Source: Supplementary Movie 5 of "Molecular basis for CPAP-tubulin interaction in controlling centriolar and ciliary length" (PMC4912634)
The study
The authors examine how the centrosomal protein CPAP binds tubulin through its PN2-3 domain, and test what wild-type and point-mutant versions of CPAP do to centrioles and cilia in human cells and in flies.

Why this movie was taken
It is the second example of the control condition in a live-imaging series that compares wild-type CPAP with a PN2-3 mutant. The cells are human RPE1 cells stably expressing wild-type CPAP tagged with GFP; the construct is described in the text as inducible. There is one channel, shown in grey: bright signal is CPAP-GFP, which marks centrioles. Time-lapse fluorescence microscopy, 40x water objective, one frame every 5 min, single panel. The printed clock (hr:min) runs from 00:00 to 07:35. Scale bar 5 µm. A white square is drawn on the frames; this movie's caption does not explain it, but in the companion control movie the square highlights the CPAP-GFP centrioles. Other bright spots are not identified by the paper.

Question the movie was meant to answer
What happens, if anything, to the size and shape of the CPAP-GFP-labelled centrioles over several hours in control cells?

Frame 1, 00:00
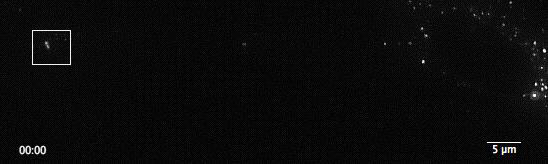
In these RPE1 cells, CPAP-GFP reports on the centrioles, the short microtubule barrels that organise the centrosome and can template a cilium. A human centriole is a ninefold array of microtubules roughly 0.5 µm long, and it normally stops growing at a set length. CPAP helps build that wall. From other work, its PN2-3 domain binds tubulin and can cap the microtubule plus end, so growth stays slow and processive, yet excess CPAP can over-elongate centrioles. This control asks whether centrioles carrying tagged wild-type CPAP, with tubulin binding intact, hold their size and shape over several hours, as the baseline for the PN2-3 mutant.

At the start, the boxed cell has a compact, slightly elongated CPAP-GFP signal about 1 µm long, with a brighter end and a dimmer one. It is probably two centrioles lying close together, although one somewhat elongated centriole would look similar near the resolution limit. No long filament extends from it.

Many more puncta lie far from the box, some around a dark area that may be a neighbouring cell's nucleus. They are too numerous for a normal centriole complement, so they could be CPAP-GFP aggregates or autofluorescent vesicles; this frame cannot distinguish them.

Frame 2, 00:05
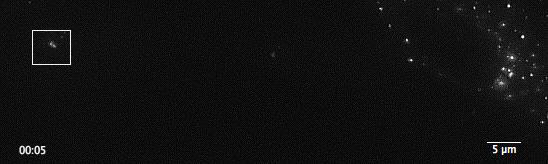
The boxed centrioles keep their size over these five minutes. Their CPAP-GFP signal is still compact, about 1 µm long and without an extension, but it has shifted by nearly 1 µm and now looks more like two unequal spots lying at a different angle. The centrosome has probably been nudged and turned by its microtubules and motors, showing the same pair from a new side. Centriole walls are known to lengthen over hours, so this change is too fast to read as growth.

In the neighbouring region, most puncta move together by roughly 2 to 5 µm toward the boxed cell, while the boxed pair moves slightly the other way. Stage drift alone would not do that, so the neighbour is probably migrating or shifting its nucleus and surrounding cytoplasm. One bright spot turns diffuse, perhaps by leaving focus. Their shared travel around the dark area fits cytoplasmic vesicles or aggregates, without deciding between them.

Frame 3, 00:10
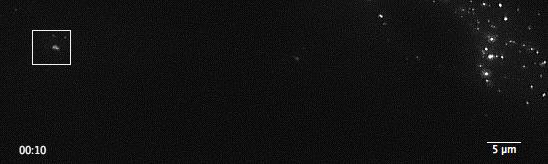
The boxed centrioles still hold their size: the CPAP-GFP signal remains a compact, unequal body about 1 µm long with no extension, and it has moved only about 0.6 µm. The centrosome is probably still being jostled by its microtubules and motors. Fainter specks beside it could be small CPAP-GFP particles or background, and do not show new centrioles.

The neighbouring cell's puncta again travel together, roughly 3 to 4 µm toward the boxed cell, so migration or displacement of its cytoplasm probably continues. Within that flow the brightest puncta also rearrange, as vesicles or loose aggregates would. The diffuse spot appears sharp again, if it is the same one, which favours a focus change over dispersal. An arc of puncta now borders a different dark area on the far side of the cluster; that could be the nucleus instead, so the earlier placement is uncertain.

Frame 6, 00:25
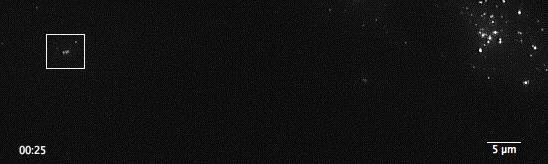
The boxed centrioles keep their size while their cell carries them along. The CPAP-GFP signal stays about 1 µm long with no extension, and by 00:25 it resolves into two, perhaps three, small spots. That fits a closely spaced pair seen from a changing angle better than wall growth. The pair moves about 1.7 µm toward the neighbour, mostly in the last ten minutes, probably as the cell migrates or repositions its centrosome.

A lone faint spot between the cells travels much farther, about 10 µm at a steady 0.7 µm per minute. This speed would suit a migrating cell's centrosome, but a vesicle is possible.

In the neighbour, the shared travel toward the boxed cell has largely stopped. By 00:15 several bright puncta have drawn into a compact cluster, which persists. Dynein could gather vesicles or aggregates toward a microtubule-organising centre this way, though none is labelled distinctly here. The arc of puncta has broken up, weakening my suggestion that it outlined a nucleus.

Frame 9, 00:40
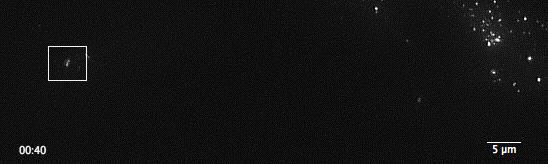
The boxed centrioles are still turning as a unit without lengthening. At 00:30 their CPAP-GFP signal stretches into a curved streak of about 1.5 µm, but by 00:35 it is compact again, and at 00:40 it is about 1 µm long and tilted steeply from its earlier line. Microtubule walls would not be expected to grow and vanish this way in five minutes, so the streak is probably motion or separation of neighbouring spots during rotation. The pair also swings sideways by about 2.5 µm by 00:35, then comes back nearly 1 µm. The neighbour's puncta do not share this swing, so stage drift is unlikely and the centrosome was probably pulled within its cell or carried along with it. A faint companion drifts from about 2 to 3 µm away, so it behaves as an independent particle.

The lone spot between the cells travels a further 8 µm or so toward the neighbour, slowing from about 0.8 to 0.4 µm per minute. At 00:35 it appears as two faint dots side by side, which strengthens the idea that it is a moving cell's centriole pair, though still unproven.

The neighbour's clustered puncta persist and draw slightly closer together, while others keep rearranging separately, as vesicles or aggregates would.

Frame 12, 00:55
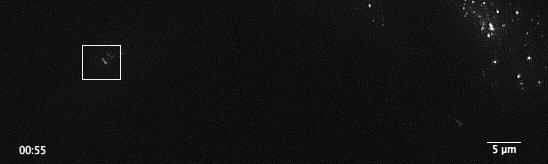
The boxed centrioles are now being carried faster, while their CPAP-GFP signal still shows no lengthening. The pair travels about 5.5 µm toward the neighbour in 15 minutes, roughly three times as far as over 00:10–00:25, yet stays about 1 µm long. It keeps one orientation until 00:50, then tilts the other way and looks slightly bent at 00:55, as a turning pair of centrioles would.

The faint companion particles travel the same way but more slowly, so the gap narrows from about 3 to 1–1.5 µm. Shared travel suggests whole-cell migration, and the closing gap could mean dynein drawing particles toward the centrosome, though the specks are too dim to track with certainty.

The lone spot advances nearly 7 µm, slowing in the last five minutes, and shows two faint dots again, which further supports a migrating cell's centriole pair.

The neighbour's clustered puncta gather into fewer, brighter bodies, consistent with loose vesicles or aggregates packing together.

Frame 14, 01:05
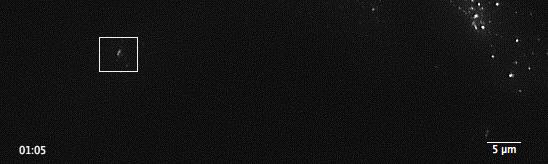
The boxed centrioles turn again without lasting elongation. At 01:00 their CPAP-GFP signal becomes a bent body about 1.5 µm long, with a dim arm where the companion particles had been closing in. By 01:05 it is a tilted, two-part body about 1 µm long. The arm was probably companions overlapping the pair, since microtubule walls would hardly grow and shrink back so fast. Faint specks now lie up to 2 µm away on the opposite side. If they are the same companions, they passed the centrosome instead of being captured, weakening my dynein idea. The pair travels about 2.5 µm, somewhat slower than before, so the cell probably keeps migrating.

The lone spot moves on at 0.4–0.5 µm per minute and ends as a short upright streak, as a rotating centriole pair might.

The neighbour's puncta resume shared travel toward the boxed cell after 01:00, by roughly 1–3 µm, while the tight cluster loosens. Their packing was therefore reversible, favouring mobile vesicles or loosely associated aggregates over fusion.

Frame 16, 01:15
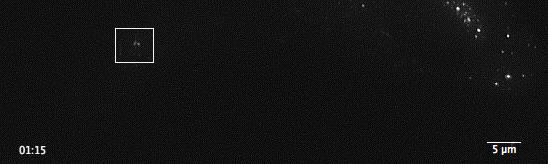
The boxed centrioles keep turning and now separate into two distinct spots, the clearest support so far for a close pair rather than one long centriole. At 01:10 their CPAP-GFP signal is a tilted body about 1 µm long with a dim arm, but by 01:15 two similar spots lie side by side, about 0.6 µm apart, and no filament persists. Rotation or slight loosening between the centrioles probably explains this; the change is too fast for wall growth. The pair also travels nearly 3 µm toward the neighbour, so whole-cell migration probably continues.

In the neighbour, the clustered puncta stretch into a band. Its leading members move nearly 3 µm toward the boxed cell, while the brightest punctum farther back moves only about 0.5 µm. This uneven transport fits mobile vesicles or loose aggregates better than a rigidly displaced structure.

The lone presumed centriole pair disappears by 01:10, perhaps by leaving focus or passing under the printed scale bar, so its loss does not imply disassembly.

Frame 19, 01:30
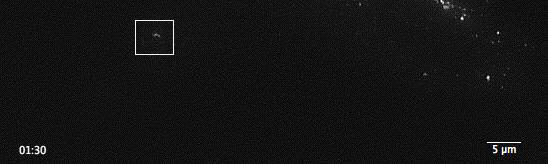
The boxed centrioles keep turning without lasting elongation, and their cell carries them another 3 µm toward the neighbour, fastest in the last five minutes. At 01:20 their CPAP-GFP signal is a bent arc about 1.3 µm long, but by 01:25 it is again two spots about 0.6 µm apart, and at 01:30 a bent body of about 1.1 µm. This reversal fits a moving, rotating pair rather than wall growth. Their total CPAP-GFP signal reaches about half its starting level at 01:20. Some CPAP may have left the pair, but bleaching or a small focus change would look the same, so this is not evidence that a centriole wall shrank.

A bright punctum in the neighbour appears at 01:20 as a short row of separate dots, then as one spot at 01:25. It was probably moving while several exposures were combined into one time point, which supports motion as a source of brief streaks. Its back-and-forth travel of roughly 3 µm per interval suits a motor-driven vesicle or aggregate, while the cluster drifts together toward the field's edge.

A faint spot emerges beside the scale bar at 01:20 and moves on at about 0.5 µm per minute, so the lone presumed centriole pair probably passed beneath the bar.

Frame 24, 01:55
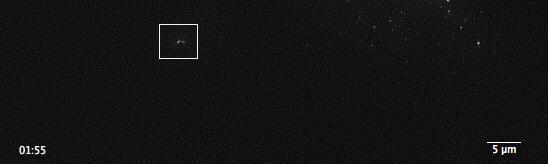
The boxed centrioles stay short, but their arrangement has become steadier. Until now each bent or stretched shape reverted within minutes, whereas from 01:30 to 01:55 the CPAP-GFP signal stays about 1.1–1.3 µm long in two or three linked spots. The bend sharpens at 01:40, nearly straightens at 01:50 and reopens by 01:55, so the spots probably hinge or turn relative to one another. A loosely linked pair would do this more readily than one stiff microtubule barrel. The third spot might be a procentriole or pericentriolar CPAP, and slight growth below the resolution limit cannot be excluded. The pair travels nearly 4 µm toward the neighbour, slowing around 01:45.

The neighbour's cluster largely leaves the field, so its loss does not mean that CPAP-GFP aggregates dissolved. A bright punctum drifts back about 5 µm toward the boxed cell after 01:35, and dimmer puncta appear dispersed nearby, as independently transported vesicles or aggregates would.

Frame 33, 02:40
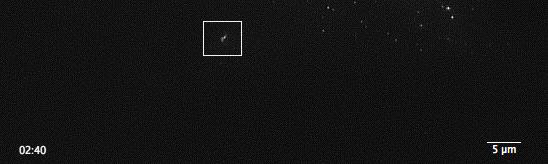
The boxed centrioles swing as a unit without lasting lengthening. Their bend flattens by 02:10, and the CPAP-GFP signal stays nearly straight at about 1 µm until 02:25. It then turns about 45° and opens at 02:30–02:35 into a thin, curved body of about 1.5 µm, among the longest spans so far, before closing by 02:40 to a steeper, two-part body of about 1–1.2 µm. Centriole microtubules are reported to grow only tens of nanometres per hour (PMC11756378), so walls would not gain and lose this much in ten minutes. A linked pair that briefly opened end to end, or lay flat in the focal plane, would explain it, and the straight spell means the hinging I suggested earlier may partly be a change of viewing angle. Growth of a tenth of a micrometre or two would be missed. The pair travels about 6 µm toward the neighbour, fastest after 02:30, so its cell probably keeps migrating.

The neighbour's puncta spread toward the boxed cell, and the gap to the nearer bright ones shrinks from about 25 to 15 µm. Two bright puncta sit near the field's edge from 02:25, so the cluster probably moved out of view rather than dissolving.

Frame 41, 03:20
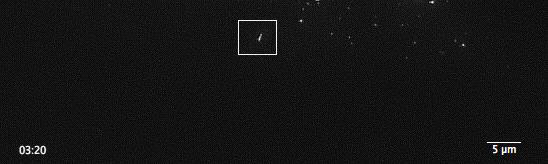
The boxed centrioles end this interval as a straight rod, without clear net growth. Their CPAP-GFP signal contracts to a bright body of about 0.8 µm by 02:45–02:55, reopens to about 1 µm at 03:00, swings nearly upright by 03:05, then holds that line at about 1.1 µm, no longer than at 02:40. The pair was probably tipped toward the optical axis and then back into the focal plane, which would stack its signal and foreshorten it. The persistent rod favours two centrioles aligned end to end, though one elongated centriole could look the same; the two separate spots seen earlier keep me with a pair. Its cell carries it another 5 µm or so at a fairly even pace.

The neighbour's nearest puncta also advance, narrowing the gap from about 15 to 6–7 µm, so both cells' contents are probably converging. Two bright puncta draw together, part, approach again and finally separate widely, if they are the same two, as independently moved vesicles or aggregates would.

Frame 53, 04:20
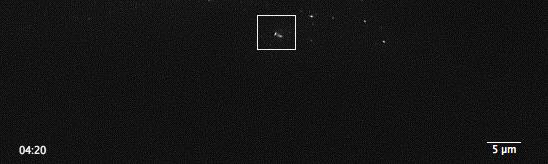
The boxed centrioles swing past upright and then open into two bodies at an angle, which strengthens the case for a linked pair. Their CPAP-GFP signal stays a straight rod of about 1–1.1 µm until 03:40. By 03:50 a short body stands beside a longer one, and through 04:10 they form a bent shape spanning up to about 1.4 µm. At 04:20 it still spans about 1.3 µm, so for the first time an opened shape lasts half an hour. The two bodies stay separately visible, so a pair opened across the focal plane explains the wider span more simply than growth. The longer arm measures nearly 1 µm, but blur inflates that, and modest elongation of one centriole cannot be excluded. Total CPAP-GFP signal also rises by about 30% over the hour, perhaps as more CPAP loads onto the centrosome, although a focus change could contribute.

The pair advances only about 2.7 µm in an hour and slips back around 03:50, so its cell's migration has probably slowed. The neighbour's brightest puncta travel roughly 12 µm toward it before stalling after 04:10. Many others disappear, some at the field's edge, so fewer visible puncta need not mean dissolution. One passes about 2 µm from the centrioles at 04:00 without visibly joining them. Faint, short streaks appear far behind the pair, perhaps elongated organelles or moving particles in another cell.

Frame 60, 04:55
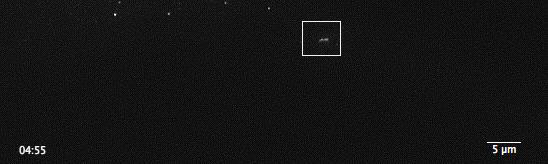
The boxed centrioles turn slowly while their cell resumes migrating. Over 35 minutes their CPAP-GFP signal rotates from a clear tilt through level to a slight opposite tilt, and travels about 6.5–7 µm, against 2.7 µm in the previous hour. The signal keeps two or three linked spots and spans about 1.2–1.4 µm. It now stays near the upper end of its earlier range instead of shrinking back within minutes. A linked pair lying flat in the focal plane would do this, but modest elongation cannot be excluded; no filament extends from it.

The neighbour's puncta stream the opposite way. One probably travels about 17 µm, passes roughly 3 µm from the centrioles near 04:45 and continues without being captured. By 04:55 the visible puncta lie behind the migrating pair, so the convergence I described has become a crossing. The two cells are probably sliding past or partly over each other, although without outlines I cannot rule out puncta moving within one cell.

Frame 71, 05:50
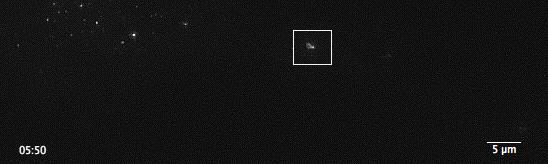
The boxed centrioles open into two bodies set nearly at right angles, the strongest support yet for a pair. By 05:15 a thin CPAP-GFP arm about 1 µm tall stands across from a brighter, shorter body. A mother centriole and its daughter are known to sit this way, although a loosely linked pair could adopt the angle too. The whole signal reaches about 1.5 µm at 05:30–05:40 and breaks into several spots, then folds into a broader body of about 1.2 µm by 05:50. Meanwhile total CPAP-GFP signal rises by roughly 40–50%, to its highest level so far at 05:40. More CPAP has probably gathered on or around the pair, and the extra spots could include procentrioles, which are known to form at right angles to their parents at the G1–S transition (PMC6570480). This movie has no marker for that, and a focus change could add to the rise. No filament or lasting overall lengthening appears, but modest growth of one arm cannot be excluded.

The pair advances about 2 µm by 05:05, then returns nearly 4 µm, so its cell probably reversed or pulled back its centrosome. Puncta repopulate the field from its edge, and the brightest travels over 10 µm in that same direction. A faint elongated spot approaches from the opposite side at about 0.5 µm per minute, perhaps another migrating cell's centrosome, and a second one enters from that side by 05:35.

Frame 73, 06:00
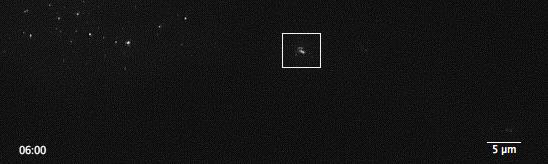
The boxed centrioles rearrange again without lengthening. From the folded body at 05:50, their CPAP-GFP signal resolves by 06:00 into a bright short rod, slightly under 1 µm long, and a dimmer curved body alongside, with the whole still spanning about 1.2 µm. The near-right-angle arrangement seen earlier has therefore not held, which favours a loosely linked pair swivelling or seen from a new angle over a rigid mother–daughter alignment. A dim speck beside the rod may be extra CPAP or background; it does not show a new centriole.

The pair continues its retreat toward the puncta by about 1.5 µm, mostly in the last five minutes. Many puncta shift by 1–2 µm in roughly the same direction, so their gap barely changes and stage drift may contribute. The faint spot behind the pair moves farther, nearly 4 µm, narrowing its gap from about 11.5 to 9 µm, so it is probably moving independently, perhaps as another cell's centrosome.

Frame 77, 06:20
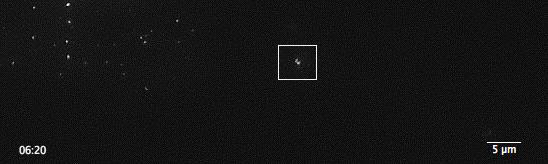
The boxed centrioles draw back into a compact pair, so the spread shapes of the past hour again leave no added length. At 06:05 their CPAP-GFP signal fans out to about 1.5 µm, with dim arms behind one bright body; it then contracts, dims at 06:15, and by 06:20 is two spots about 0.45 µm apart, spanning about 1 µm, as at the start. The dim arms were probably the second centriole or loose CPAP rotating out of focus. A pair tilted toward the optical axis would also look short, so this does not exclude slight growth. The pair travels only about 1.7 µm.

The faint spot behind it moves about 8 µm by 06:15, closes to 4.5 µm and passes to one side while fading, probably out of focus. It is not converging on the centrosome.

The puncta no longer follow the pair: the brightest probably retreats about 9 µm, mostly after 06:10, while others barely move. This fits independent transport and makes shared stage drift a poor explanation now.

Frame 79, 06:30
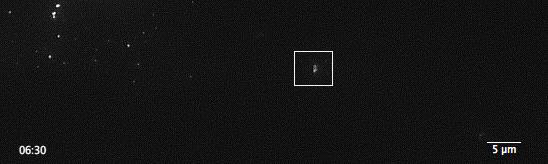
The boxed centrioles are swung sharply around without lengthening. At 06:20 their CPAP-GFP spots lie along one diagonal. By 06:25 they form a short rod along nearly the opposite diagonal, and by 06:30 an almost upright body with one bright end and one or two weaker spots. Its span stays about 1.1 µm throughout, within blur of the starting size, and its total signal falls by only about 5%. A linked pair turned by microtubule forces would do this, with CPAP simply seen from a new side.

The pair also moves about 2.7 µm away from the puncta, at a steady 0.25–0.3 µm per minute, so its cell has probably resumed moving in that direction.

The puncta mostly drift the other way by roughly 1–3 µm, again making shared stage drift unlikely. Several bright ones sit in a row, perhaps vesicles or aggregates along a microtubule bundle. The row shifts together until 06:25, then breaks up as some bunch near the field's edge, which favours loose particles over a fixed structure.

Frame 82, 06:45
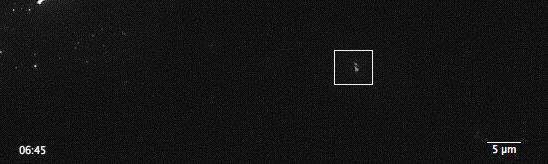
The boxed centrioles are now carried quickly away from the puncta, about 6 µm in 15 minutes at roughly 0.45 µm per minute before slowing after 06:40. Their cell has probably sped up its migration. On the way, their CPAP-GFP signal rearranges without clear growth: a dim side arm appears at 06:35 and is gone by 06:40, leaving two distinct bodies about 0.7 µm apart. By 06:45 these have parted slightly, so the whole spans about 1.4 µm, which is within its earlier range. A widening gap between two bodies fits a loosely linked pair opening or turning better than a wall lengthening.

The puncta move the opposite way by differing amounts, the brightest trackable one by about 14 µm. A faint, blurred spot, perhaps the one that passed the pair earlier, travels about 7 µm in that direction too, while another near the scale bar barely moves, so stage drift cannot explain the divergence. By 06:45 a bright elongated body, probably bunched puncta, lies at the field's edge.

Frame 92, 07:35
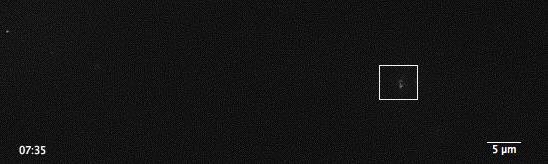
The boxed centrioles finish the movie as a compact linked pair, with no filament and no clear net growth after more than seven hours. They nearly stall until 07:00, then travel about 7 µm farther from the puncta at roughly 0.2 µm per minute, so their cell has probably resumed migrating. On the way their CPAP-GFP signal tilts one way and back, curls at 07:25, and spans about 1.4 µm; by 07:35 it is about 1.2 µm. Its total signal holds steady until 07:25, then drops by over a third in ten minutes. That is too abrupt for bleaching, so the pair has probably slipped out of focus, although real loss of CPAP would look similar. The final span is 0.1–0.2 µm above the typical first-hour value, a difference that pose and blur could produce, so slight growth remains possible. The record fits wild-type CPAP, with tubulin binding intact, keeping wall growth restrained, but only the mutant comparison can test that.

The bright body slides out of the field by 07:20, and nearly all puncta follow, so their disappearance is not dissolution. Two faint spots move the same way at different speeds, about 0.35 and 0.15 µm per minute, as separate cells' centrosomes or vesicles might.

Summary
Centrioles are microtubule barrels whose final length is tightly limited. CPAP helps build their walls, and other work shows that its PN2-3 domain binds tubulin and can cap microtubule ends, that CPAP together with CP110 imposes very slow growth, and that excess CPAP can over-elongate centrioles (PMC11756378). In this RPE1 cell, wild-type CPAP-GFP marks a compact body about 1 µm long at 00:00, probably a close centriole pair. It rotates, bends and opens throughout: two spots separate at 01:15, a thin body reaches about 1.5 µm at 02:30–02:35, a straight rod forms by 03:20, and two arms stand nearly at right angles around 05:15. The longest shapes fold back, and the pair ends at about 1.2 µm at 07:35. Its total CPAP-GFP signal halves by 01:20, climbs almost threefold by 05:40, then settles and drops abruptly after 07:25. Microtubule forces probably turn the pair while the cell migrates, carrying it about 52 µm from start to finish, with a slow spell from 03:20 to 04:20 and a reversal after 05:05. Numerous unidentified puncta, perhaps vesicles or CPAP-GFP aggregates, approach the pair, cross past it around 04:20–04:55 and later leave the field.

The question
The CPAP-GFP-labelled centrioles show no large elongation over 7 h 35 min. The typical span is about 1.0 µm until 03:40, 1.2–1.3 µm from 03:45 to 05:55 while the pair is opened, 1.0 µm again from 06:00 to 06:35, and 1.2 µm at the end, with no lasting filament. The return to 1.0 µm at 06:00–06:35 argues for reorientation, although a tilted pair would also look short. The same measure does detect growth elsewhere: in the companion EE343RR mutant cell it rises from about 1.6 to over 2.5 µm by about 03:20, and several extensions radiate from the centrosome. The movie answers only partly on exact size. Centriole microtubules are reported to grow tens of nanometres per hour (PMC11756378), so growth of 0.1–0.2 µm, or of one member, would be hidden by blur and tilt. One cell, with expression not matched to the mutant's, cannot establish that PN2-3 tubulin binding restrains growth.

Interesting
1. The pair's CPAP-GFP signal nearly triples between 01:20 and 05:40 without a matching gain in length. CPAP may be loading onto the centrosome or onto new procentrioles, or the pair may be returning to best focus; the companion wild-type cell brightens about twofold too. I am confident of the change, not of its cause. Z-stacks with a procentriole marker such as SAS-6, an S-phase marker and a constant centriole reference would separate these.

2. The paired spots part and swivel (01:15, 05:15, 06:45), and the near-right angle is lost by 06:00. The centrioles may be loosely linked, as after disengagement. I am moderately sure of the rearrangement, less of its cause. Fast 3D imaging with centrin and a mother-centriole marker, with and without rootletin or C-Nap1, would test it.

3. The puncta and the pair pass in opposite directions (04:20–04:55), and no punctum visibly joins the pair. Two cells may slide past or over each other, or one cell may sort its cargo. The opposing travel is clear, its cause uncertain. Membrane and nuclear labels would settle it; lysosome markers and untagged cells would identify the puncta.

